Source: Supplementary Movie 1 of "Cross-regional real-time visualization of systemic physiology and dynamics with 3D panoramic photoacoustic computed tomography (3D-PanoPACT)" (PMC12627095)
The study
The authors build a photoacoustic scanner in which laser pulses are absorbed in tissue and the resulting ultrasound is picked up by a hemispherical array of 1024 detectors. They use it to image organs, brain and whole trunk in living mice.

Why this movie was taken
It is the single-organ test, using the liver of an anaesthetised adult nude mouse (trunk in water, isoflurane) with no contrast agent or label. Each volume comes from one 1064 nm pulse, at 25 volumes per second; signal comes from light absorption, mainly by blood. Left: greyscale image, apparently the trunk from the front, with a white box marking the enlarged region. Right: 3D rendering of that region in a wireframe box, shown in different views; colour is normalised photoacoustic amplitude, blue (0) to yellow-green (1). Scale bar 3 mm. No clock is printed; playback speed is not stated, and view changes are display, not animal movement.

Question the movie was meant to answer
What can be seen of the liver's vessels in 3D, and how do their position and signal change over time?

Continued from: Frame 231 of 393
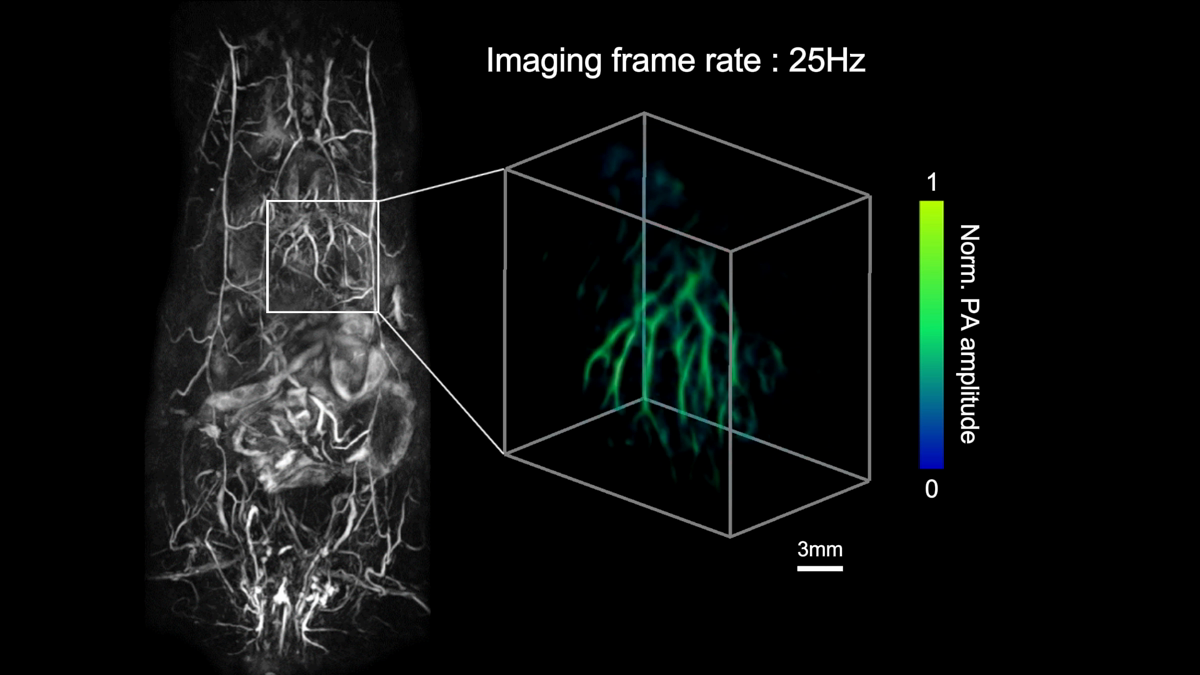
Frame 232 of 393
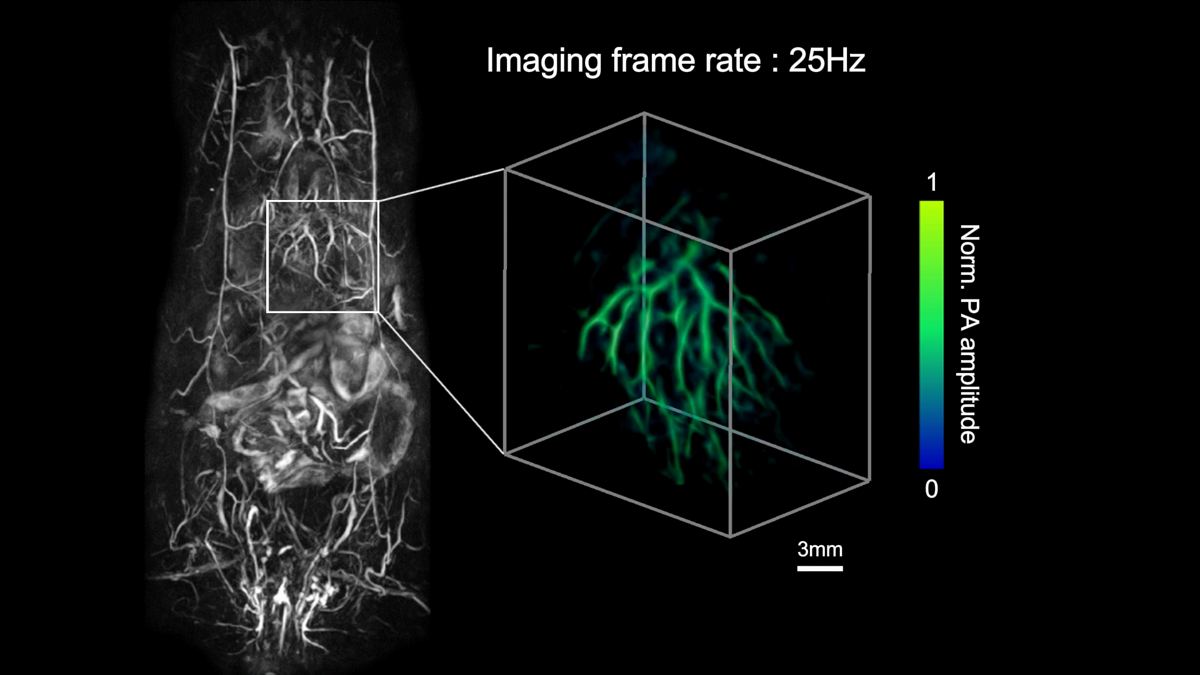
The fast phase of the second recoil is shown again, as elastic lungs and chest wall, helped by abdominal pressure, push the relaxed diaphragm headward. In one new volume the main fork rises about 2.1 mm in projection and the near-side branches about 2.3 mm, roughly 50–55 mm/s if no volume was skipped. With the step before it, about 4 mm of the roughly 5.4 mm descent has been recovered. Its match with the second breath is exact because it is the same breath, so it says nothing about how alike successive contractions are.

Far-side branches, faint and broken a volume ago, become long and continuous, and many tailward vessels reappear. Refilling them all in about 0.04 s is unlikely, so the liver has probably moved and untilted back into the imaged, well-lit region.

The two headward patches give way to one fainter, more headward patch. The presumed intercostal vessels persist as faint curved streaks, as expected before recoil is complete.

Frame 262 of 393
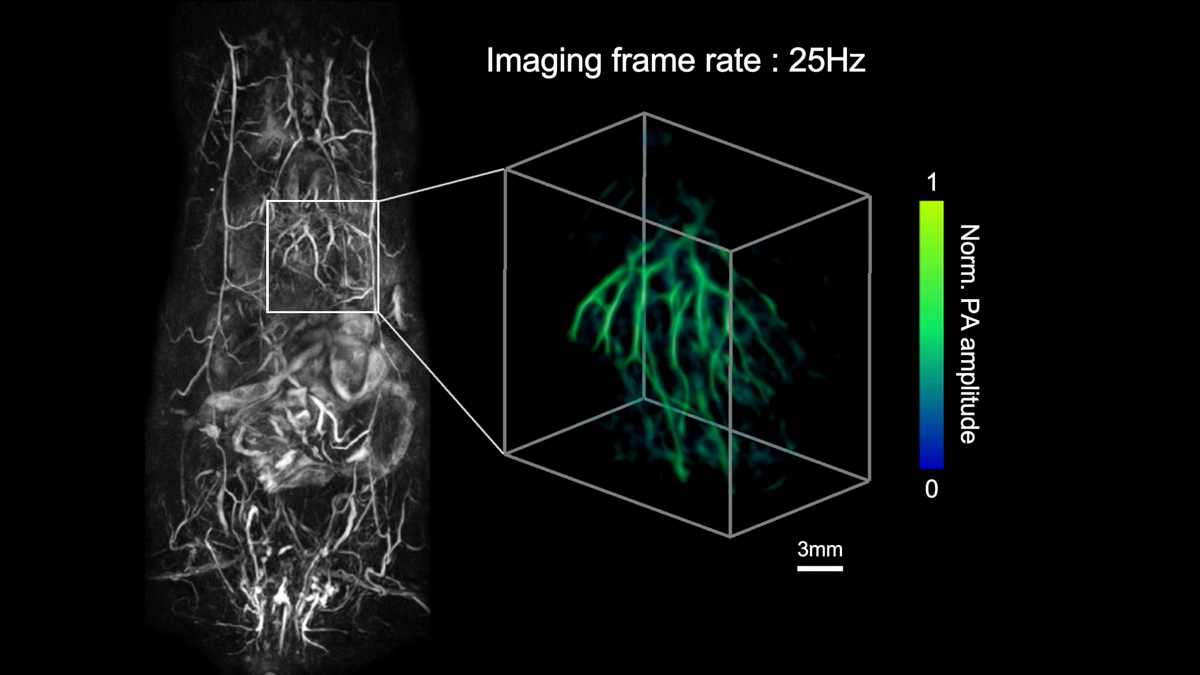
The end of the second recoil and the rest after it are shown again, with the diaphragm presumably relaxed. The liver's main fork rises about another 1 mm in projection by about frame 237, creeps a few tenths of a millimetre more by about frame 243, then holds still. This returns the full 5.4 mm descent, and because the liver also came back to the same place after the first breath, its resting position is reproducible across two real breaths.

The tree moves back almost as one piece; its lowest visible ends stay level at the tailward limit of the imaged volume, so no lengthening is shown. The curved apical trunk rejoins the tree. Fine tailward and far-side vessels fill in gradually by about frame 247 and then flicker. The trunks brighten slightly over the same period, so settling or light could explain this, and local refilling is unproven.

The presumed intercostal vessels fade to traces and the headward patch to a remnant. This frame is the last volume of the recorded stretch, which ends before another breath begins, so the length of this pause is unknown.

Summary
The diaphragm pushes the mouse's liver tailward, and passive recoil of lungs and chest wall, with abdominal pressure, most likely returns it. Haemoglobin outlines a branching tree converging toward the diaphragm, probably mainly hepatic veins draining toward the vena cava. The movie is one stretch of 131 frames shown three times (restarting at frames 132 and 263), so it records only two breaths. They begin near frames 33 and 91 and are lowest near frames 39 and 98, reaching about 5.1 and 5.4 mm in projection. About a third of the frames repeat the previous volume. The stretch holds about 90 different volumes, 3.6 s at 25 per second if none is skipped. On that clock the breaths begin at about 0.8 and 2.4 s, each descent takes about 0.2 s, and most recoil is over within about 0.2–0.3 s. Between the breaths the liver rests for about a second, in nearly the same place as in frame 1. The tree keeps its branching order and moves almost as one piece.

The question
The movie answers partly. It clearly shows the liver's larger vessels in 3D, from converging trunks to thin tailward branches, and their position over time: descent (frames 33–39, 91–98), recoil (39–47, 98–107) and reproducible rest (1, 79, 131). Trunks stay visible throughout, whereas fine tailward vessels vanish during descent and return with recoil, probably because they pass beyond the tailward limit of the imaged volume; tilt, light and blood content may add to this. One wavelength cannot separate hepatic from portal veins or report oxygenation, and flow was not measured. Breathing was not recorded independently, and two breaths cannot show whether the rhythm is regular.

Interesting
First, the single onset interval is about 40 volumes, or 1.6 s: about 37 breaths per minute, slower if volumes were skipped. Isoflurane-anaesthetised mice elsewhere breathed at 75–97 per minute (PMC4858227), so this animal was probably deeply anaesthetised. I am confident of the replay and fairly confident of the slow rate; a longer record with airflow would test its regularity.

Second, the liver follows a loop: it shifts sideways by about 1.6 mm while descending and returns along a different line, with a tilt of a few degrees. The sideways shift disappears at the turnaround of the second breath and in the first recoil step of the first. Branches from apex to lower tree move nearly equally, so I see no compression; the lowest ends lag only where the imaged volume cuts them off. Tracking branch points in 3D could separate tilt from translation.

Third, at rest all vessels flicker together, a few percent in trunks and about ten percent in faint vessels, about once every five volumes, near 5 Hz. The forks tremble at a similar rate by only 0.01–0.02 mm. The heart may drive this; the authors' supplement names a 3.9 Hz heartbeat component. Laser pulse energy could explain the flicker, though not movement, and the tremble is near the limit of measurement. Simultaneous electrocardiogram and pulse-energy records would decide.

